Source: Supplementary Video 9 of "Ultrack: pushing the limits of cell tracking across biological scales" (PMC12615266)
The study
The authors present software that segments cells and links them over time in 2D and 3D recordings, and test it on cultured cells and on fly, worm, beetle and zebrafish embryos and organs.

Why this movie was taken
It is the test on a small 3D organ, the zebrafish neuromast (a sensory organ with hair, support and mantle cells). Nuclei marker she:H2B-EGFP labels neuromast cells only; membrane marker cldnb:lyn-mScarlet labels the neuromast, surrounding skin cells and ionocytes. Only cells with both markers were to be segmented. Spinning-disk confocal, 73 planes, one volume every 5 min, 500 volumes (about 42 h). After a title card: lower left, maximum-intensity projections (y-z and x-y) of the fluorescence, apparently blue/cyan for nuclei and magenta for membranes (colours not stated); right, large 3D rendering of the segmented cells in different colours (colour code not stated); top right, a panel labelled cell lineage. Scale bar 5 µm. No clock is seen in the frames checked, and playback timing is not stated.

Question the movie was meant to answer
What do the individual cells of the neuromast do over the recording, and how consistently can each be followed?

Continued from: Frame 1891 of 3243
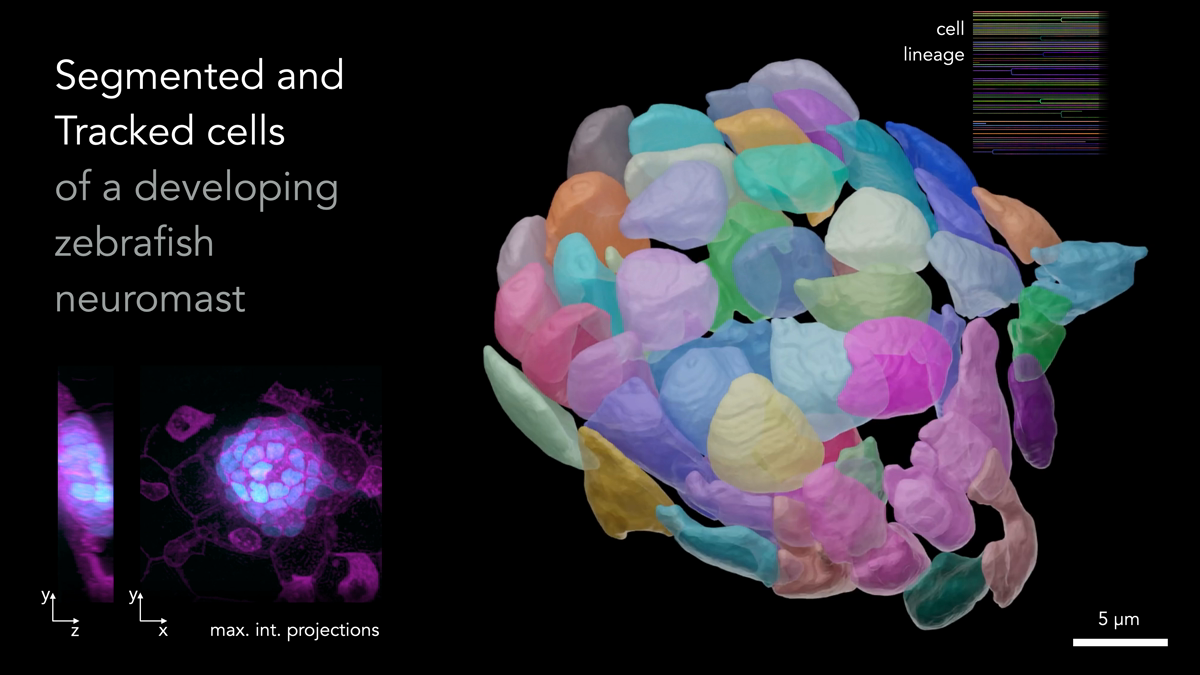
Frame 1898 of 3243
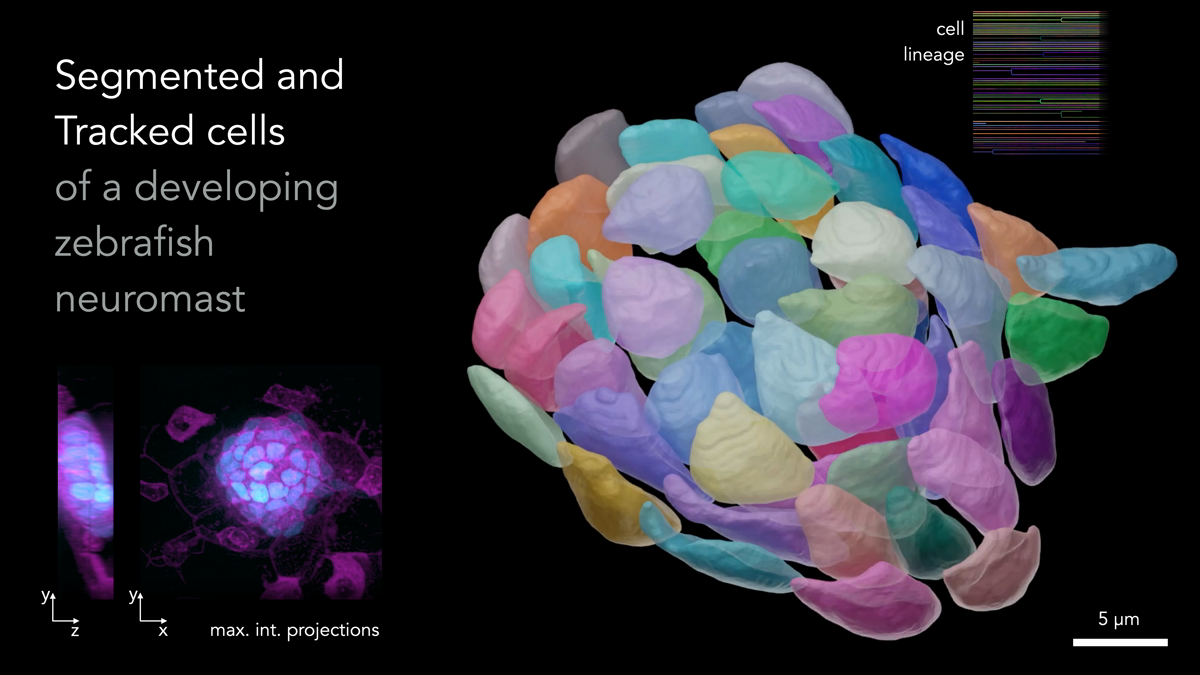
The neuromast's flank returns almost at once to smooth, separate cells, so the upheaval I described last was probably not cell behaviour. Within a few frames, perhaps a single 5-minute volume, the hooked rim cell is plump again, its lobed neighbours regain smooth outlines, and the gap beside the core is refilled by cells already being tracked. The outer cell that seemed to draw back is stretched out again, so that retraction should be discounted too.

Real protrusions can reverse within minutes, but many neighbours deforming and recovering together better fits a brief movement of the fish during the stack or misplaced boundaries between thin cells. A small displacement of the other rim cells makes movement plausible.

The same cells appear to keep their identities through the disturbance, with no daughter pair or new lineage fork, so no division or loss needs to be invoked here. The core keeps its neighbours.

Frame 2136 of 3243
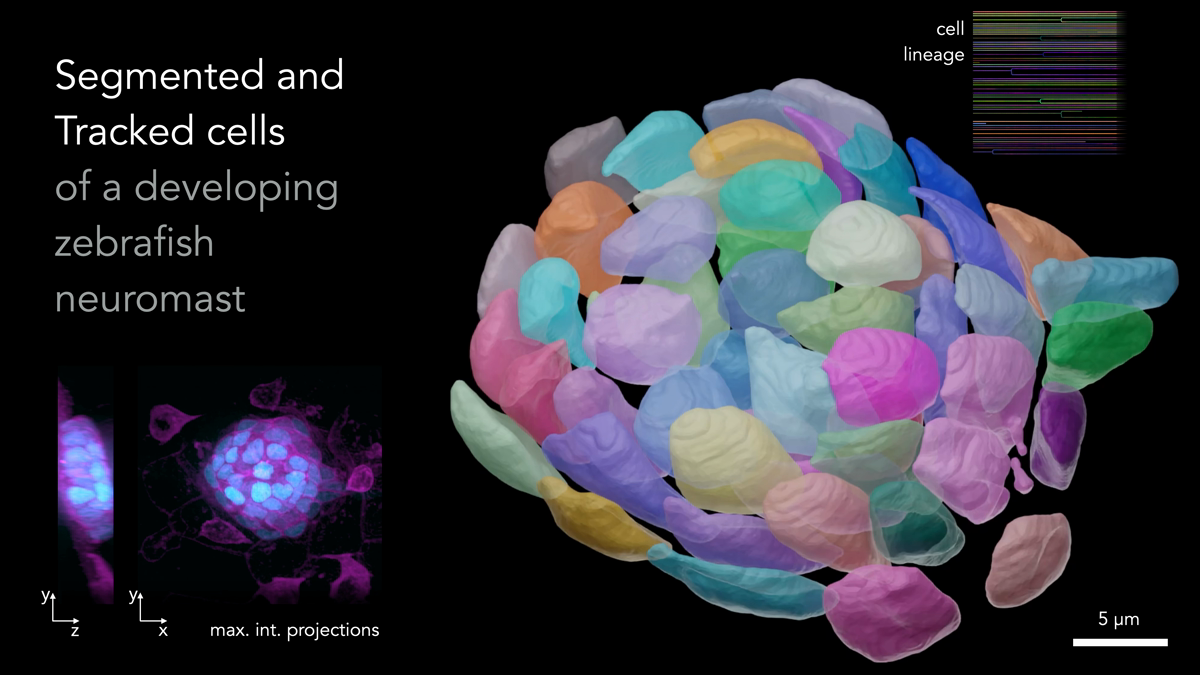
The neuromast keeps its central cells in place while its rim goes on remodelling, and I see no division over roughly three hours. Along one flank, a mantle-like cell shortens and leaves a gap beside its neighbour, then lengthens again until the two tips meet, probably by retracting and re-extending a thin process. At the end that divided earlier, another rim cell flattens, swings outward and finally stands apart as a plump body. It may be loosening from the ring, though contact through unsegmented membrane is possible.

Near it, two adjacent flank cells broaden, and tiny bodies appear beside one only at the end. These could be apoptotic fragments, but pieces of a thin protrusion cut off by segmentation are more likely, because the whole organ jumps by nearly a micrometre at about this moment, as if the fish moved. The same movement could exaggerate the rim cell's separation. A deep cell under the bright pink central cell also drops from view, so it may have been covered or mistracked.

The lineage gains no fork, so the flank swelling I suspected of preceding mitosis is not supported.

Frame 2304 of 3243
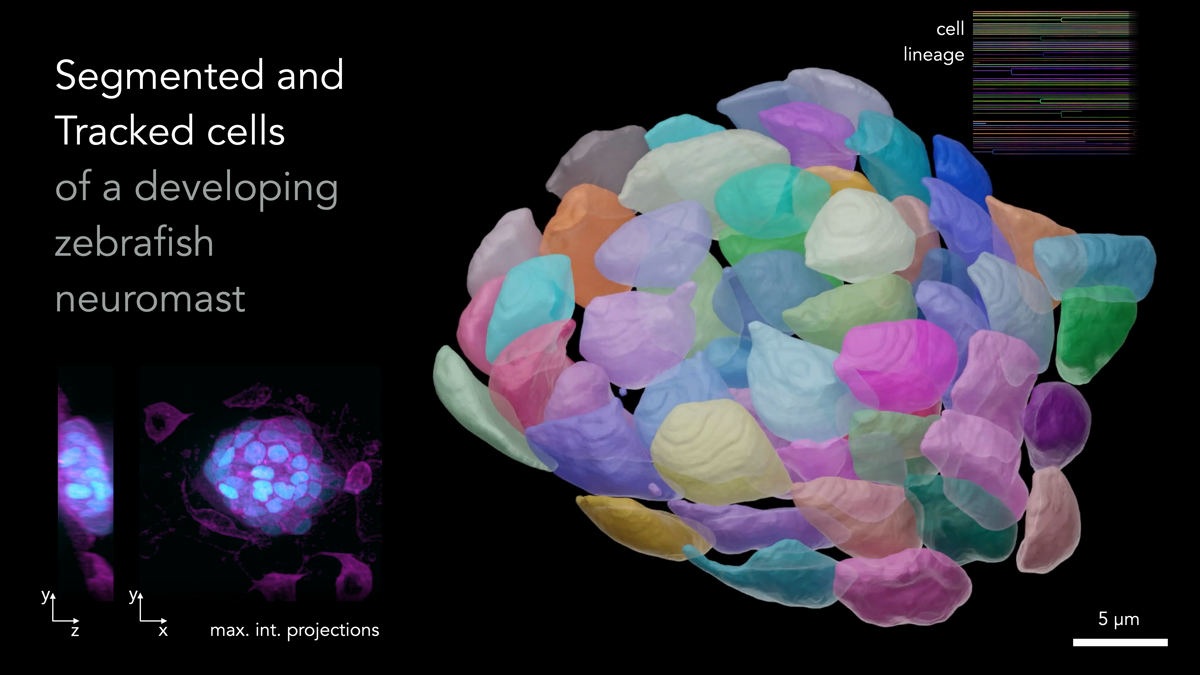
The neuromast repairs its border and exchanges which cells lie uppermost, again with no clear division. The rim cell that stood apart returns early as a curved body against its flank neighbours and stays close, so its separation was reversible and probably reflects a shape change in a cell still joined to the epithelium. The tiny bodies beside the flank pair vanish while both cells remain intact, which favours protrusion or segmentation fragments over the apoptotic fragments I considered. A rim cell beside them goes from slender to plump.

At one end, a partly hidden pale cell broadens midway and comes to overlie its neighbour, which sinks mostly from view. A squeezed cell next to it widens later. These cells may be changing depth as nuclei move along the apical-basal axis. The rise could precede mitosis, but no daughters or new lineage fork are evident.

The core keeps its neighbours while the organ tapers on the opposite flank, in the projection too, probably by another reversible rearrangement or tilt.

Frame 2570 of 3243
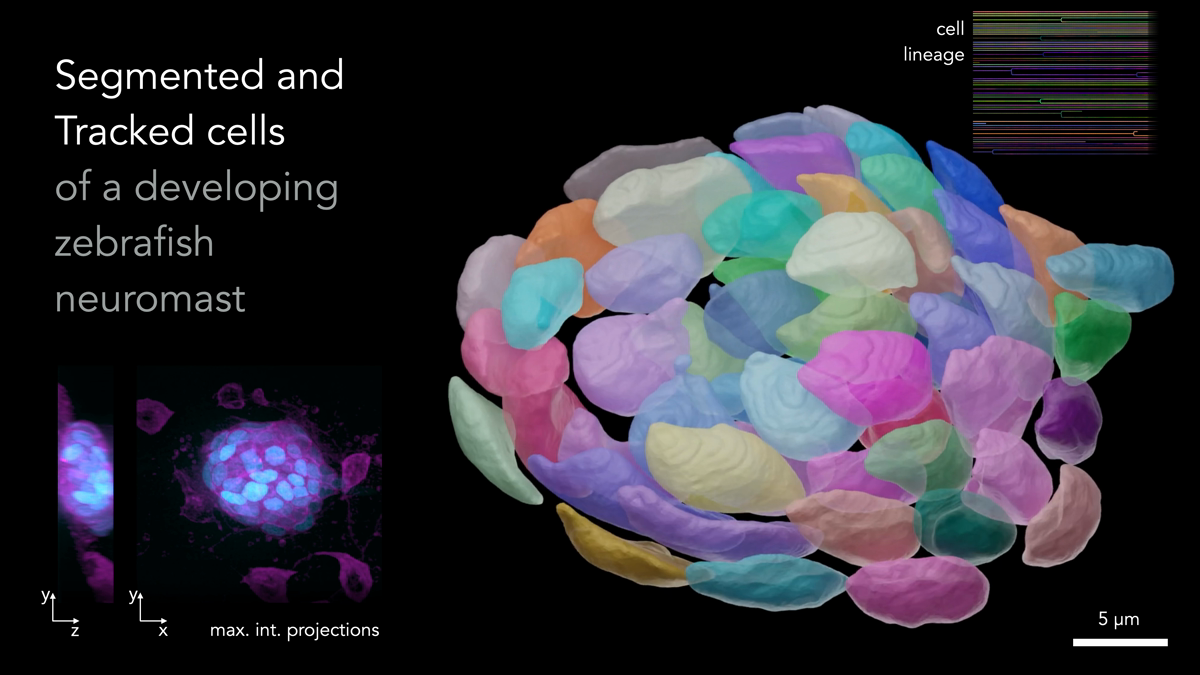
The neuromast resumes dividing after a quiet stretch of about 14 hours. At one end, just outside the core, a rim-side cell swells, rounds and overlies its neighbours, then is replaced by two tracked bodies side by side; both persist and narrow in among their neighbours. The matching lineage fork lies on a branch of an earlier one: this mother was itself born in the second division, about 24 hours before. That fits a support cell that re-enters the cell cycle, as expected of pool renewal rather than a terminal division into hair cells. No condensed chromosomes are clearly resolved here.

A second fork starts slightly earlier, but one of its branches stops after about 40 minutes, so it may be a brief false split or a lost daughter rather than a lasting division. A newly visible body under the bright pink central cell could belong to it, or be a deep cell rising or re-tracked.

Core cells otherwise keep their neighbours. On the opposite flank, the pink cells lengthen along the border and the small cell beside them drops mostly from view. At the end, the organ becomes squatter, in the projection too, and the space beside the core widens. Tilt, fish movement or real rearrangement could explain that; the gap alone does not show cell loss.

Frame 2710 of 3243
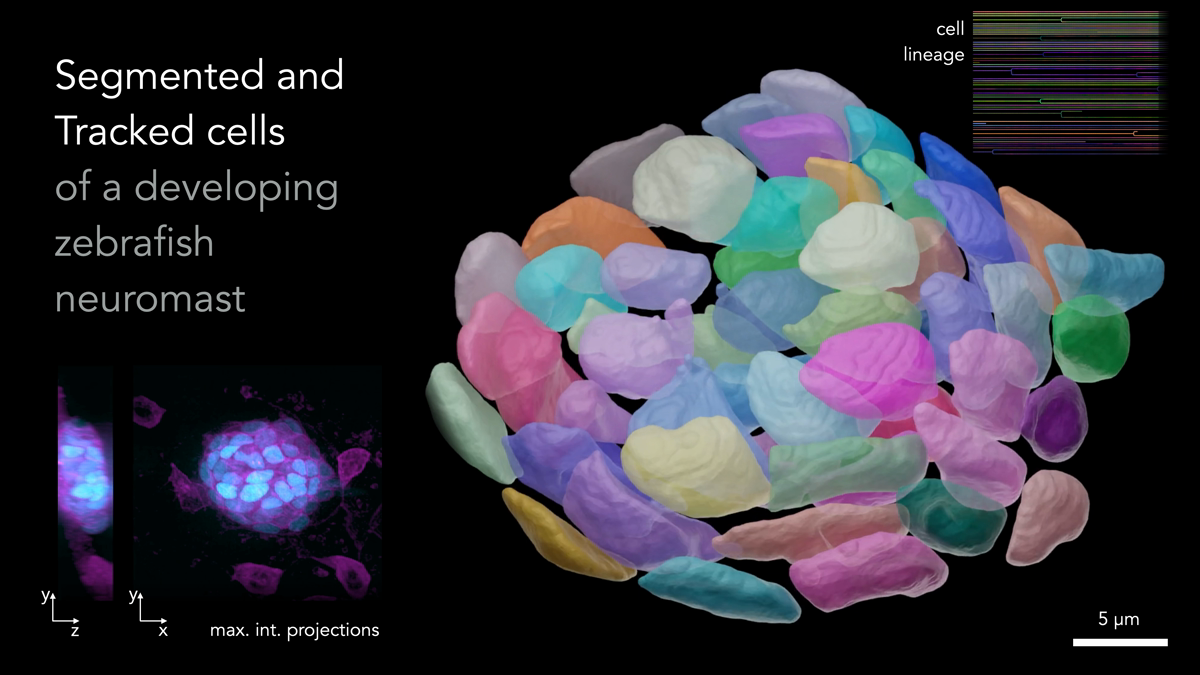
The neuromast refills the space beside its core with existing cells, with no clear division or loss. A small cell that was mostly hidden between the pink end cell and the core becomes progressively exposed. Late on, a pale core cell reaches a lobe beneath the neighbouring peaked cell, which itself narrows. These cells are probably shifting depth and spreading along their neighbours. The organ also becomes less squat, so that shape was reversible, and the earlier gap now looks like rearrangement or tilt rather than death.

Near the same end, a long, pale rim-side cell abruptly becomes compact and round only at the close. This could be mitotic rounding, but no daughters, condensed chromosomes or new lineage fork confirm it, and a redrawn boundary remains possible. An orange neighbour shows a small outer tip twice and loses it each time, so that is probably a brief protrusion or segmentation flicker.

On the opposite flank, one cell lengthens along the border, while most core cells keep their neighbours.

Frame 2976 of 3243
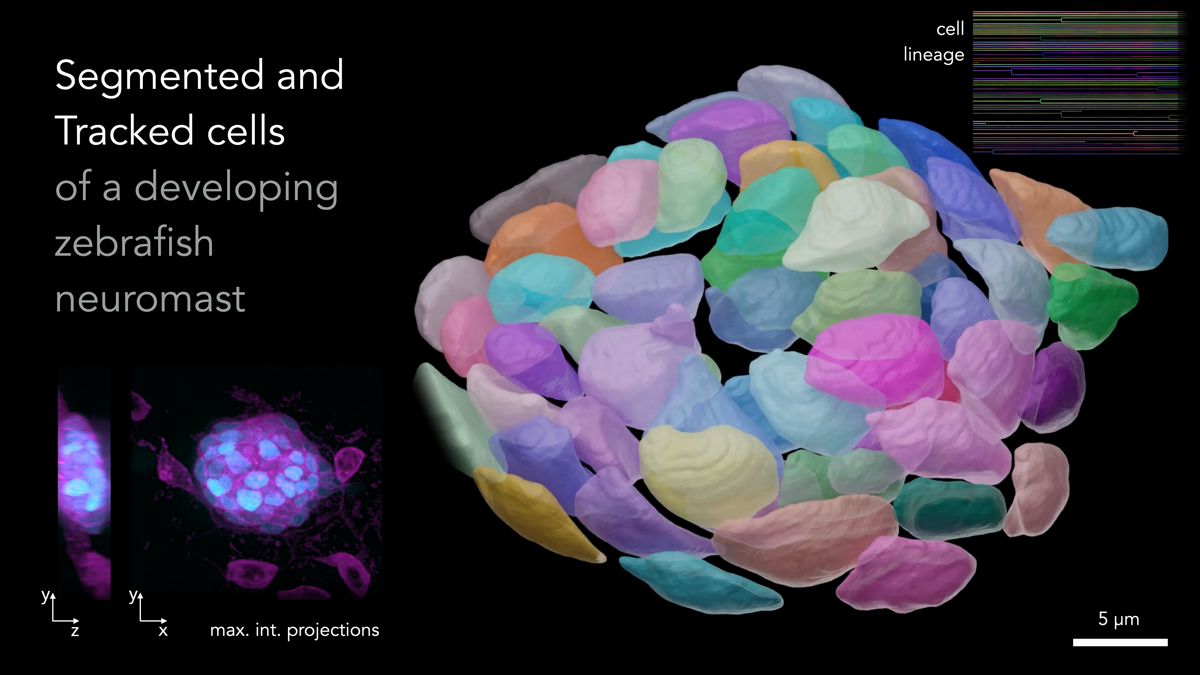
The neuromast divides twice more. At the end that has been most active, the rim-side cell that had just rounded is promptly replaced by two tracked cells side by side, which persist, so the rounding was mitotic rather than a redrawn boundary. About two hours later, beside that end, a deep pink cell overlapped by a broader pink neighbour drops out of the segmentation, leaving a gap that two new adjacent cells fill about half an hour afterwards. The gap was not a loss: in the projection H2B-EGFP there becomes a rounded nucleus, then coarse clumps and a plate-like mass, then two separated masses, which is mitosis. Segmentation probably failed on the rounded mother until her daughters appeared.

Two lineage forks match these events. The second lies on a branch of the earlier flank division, so its mother was born about 20 hours before, as a renewing support cell might be. The daughters' fate is untested.

On the opposite flank, a pale green border cell looks two-lobed only at the close, so its division is unconfirmed. Tiny bodies near the first pair flicker in and out, as segmentation fragments would, rather than marking death.

The lobe beneath the peaked core cell withdraws and the central space reopens, so that refilling was temporary. Other core cells largely keep their neighbours.

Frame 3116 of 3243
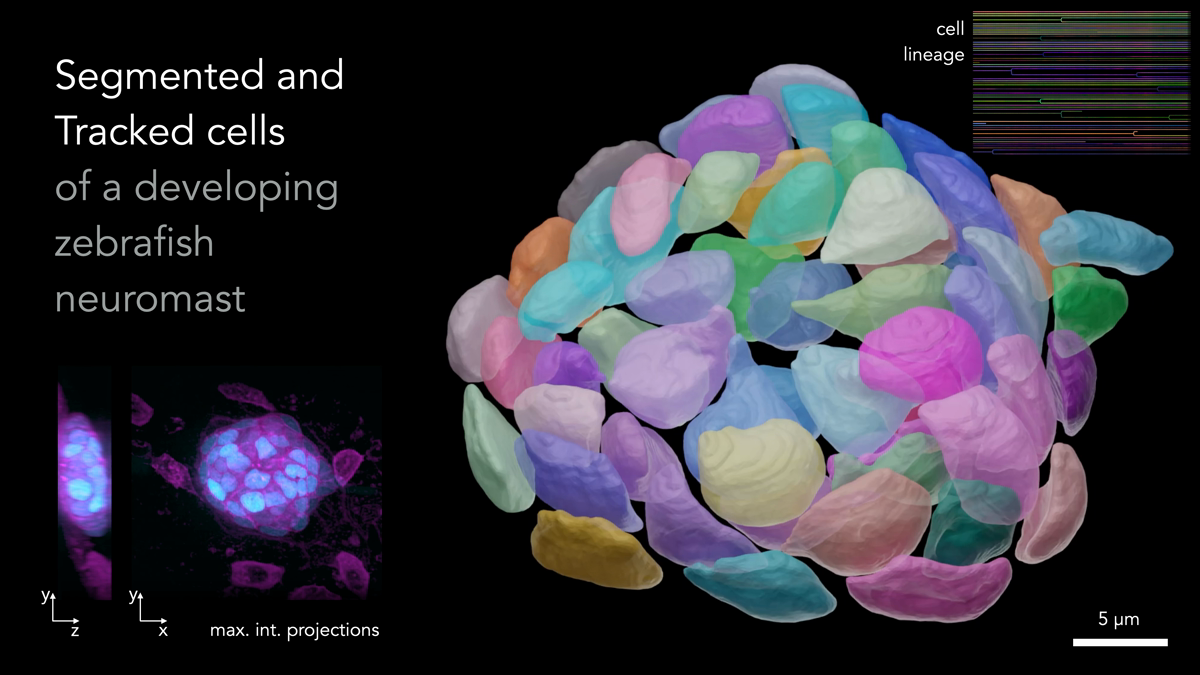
The neuromast reaches the end of the recording without a clear new division or loss, its cells sliding over one another instead. At the most active end, a pale cell broadens and covers part of a purple neighbour, which shrinks from view but stays tracked. A broad cell at the same end narrows and tilts as a deeper neighbour becomes exposed beside it. These cells are probably changing depth and outline while keeping their junctions.

On the opposite flank, the pale green cell that looked two-lobed ends as one body, mostly covered by neighbours, so its suspected division is not supported. A dark teal border cell spreads inward over it, then partly retreats.

Late on, a core cell sends a sharp taper toward the centre, and that end of the rim moves inward, narrowing the organ. Rearrangement, tilt or tissue drift could do this.

The lineage tracks now run to the panel's end with no evident new fork. Most are unbranched, so many cells were followed without dividing, while a minority divided.

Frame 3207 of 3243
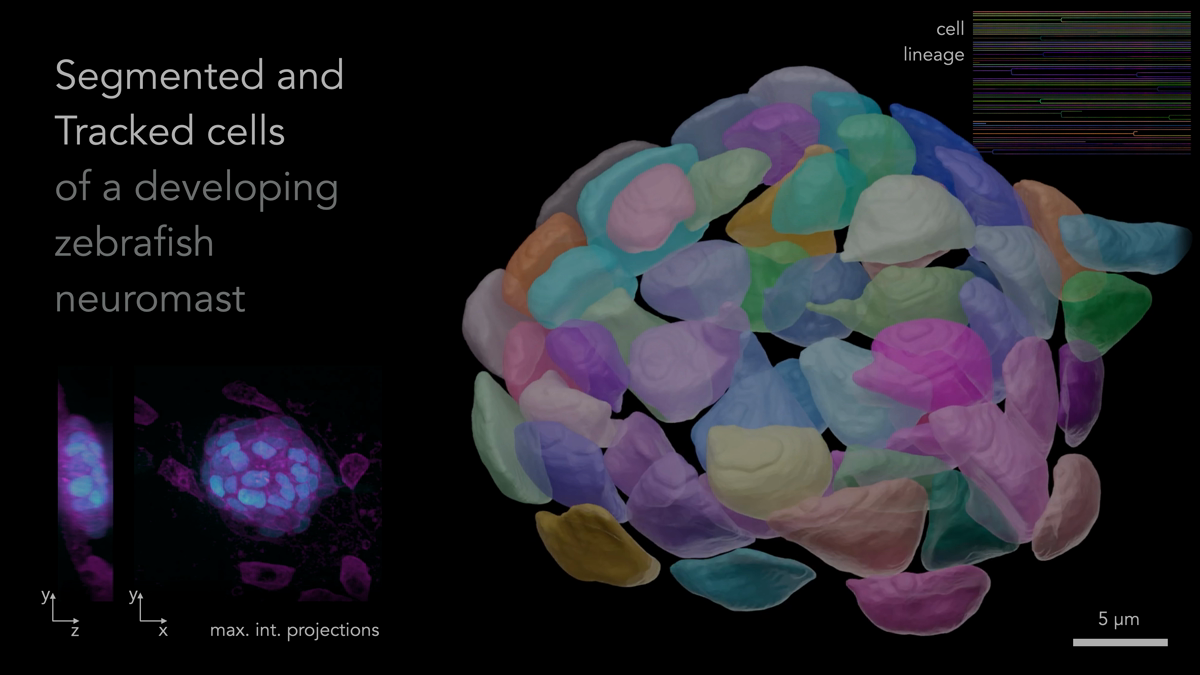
The neuromast ends the recording still remodelling at its edges, with no new division or loss evident. From frame 3177 onward its cells hold identical shapes while the picture fades, so that stillness is a held last volume, not quiescence.

Before that, the core cell that had sent a taper toward the centre loses it, then regains it as a thin finger that persists. This is perhaps a narrow apical neck or process near the limit of segmentation. At one end, a cell spreads around its pink neighbour until it nearly encircles it, probably as their overlap in depth changes. The outlying rim cell stretches away until the rendered region cuts it off, while two border cells on another side shorten. The pale green flank cell is uncovered again as a single body, further weakening its suspected division.

Overall, the tracks support a largely stable core, a mobile rim and scattered probable support-cell divisions. Cell fates remain untested.

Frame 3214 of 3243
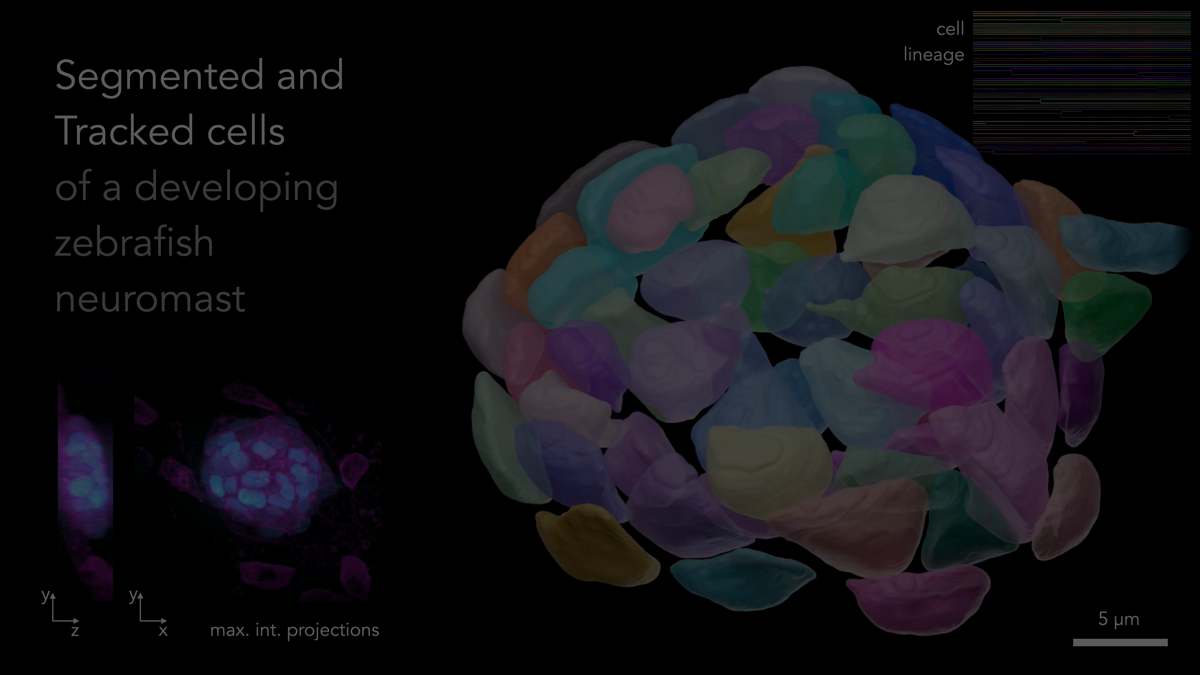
The neuromast shows no new biology here: every cell keeps the same outline, overlap and neighbours, and the lineage gains no fork, because the last recorded volume is still held while the picture fades. The nuclear and membrane signals dim together with the lettering, so this is not loss of H2B-EGFP or lyn-mScarlet, nor cell death.

The held volume adds no time either, so the core cell's thin finger and the cell nearly encircling its neighbour gain no support as lasting structures from remaining in view. The finger's persistence in my last note should therefore count only up to the point where the volume stopped changing. Both could be brief shapes caught at the end, or boundaries that the segmentation drew between cells overlapping in depth.

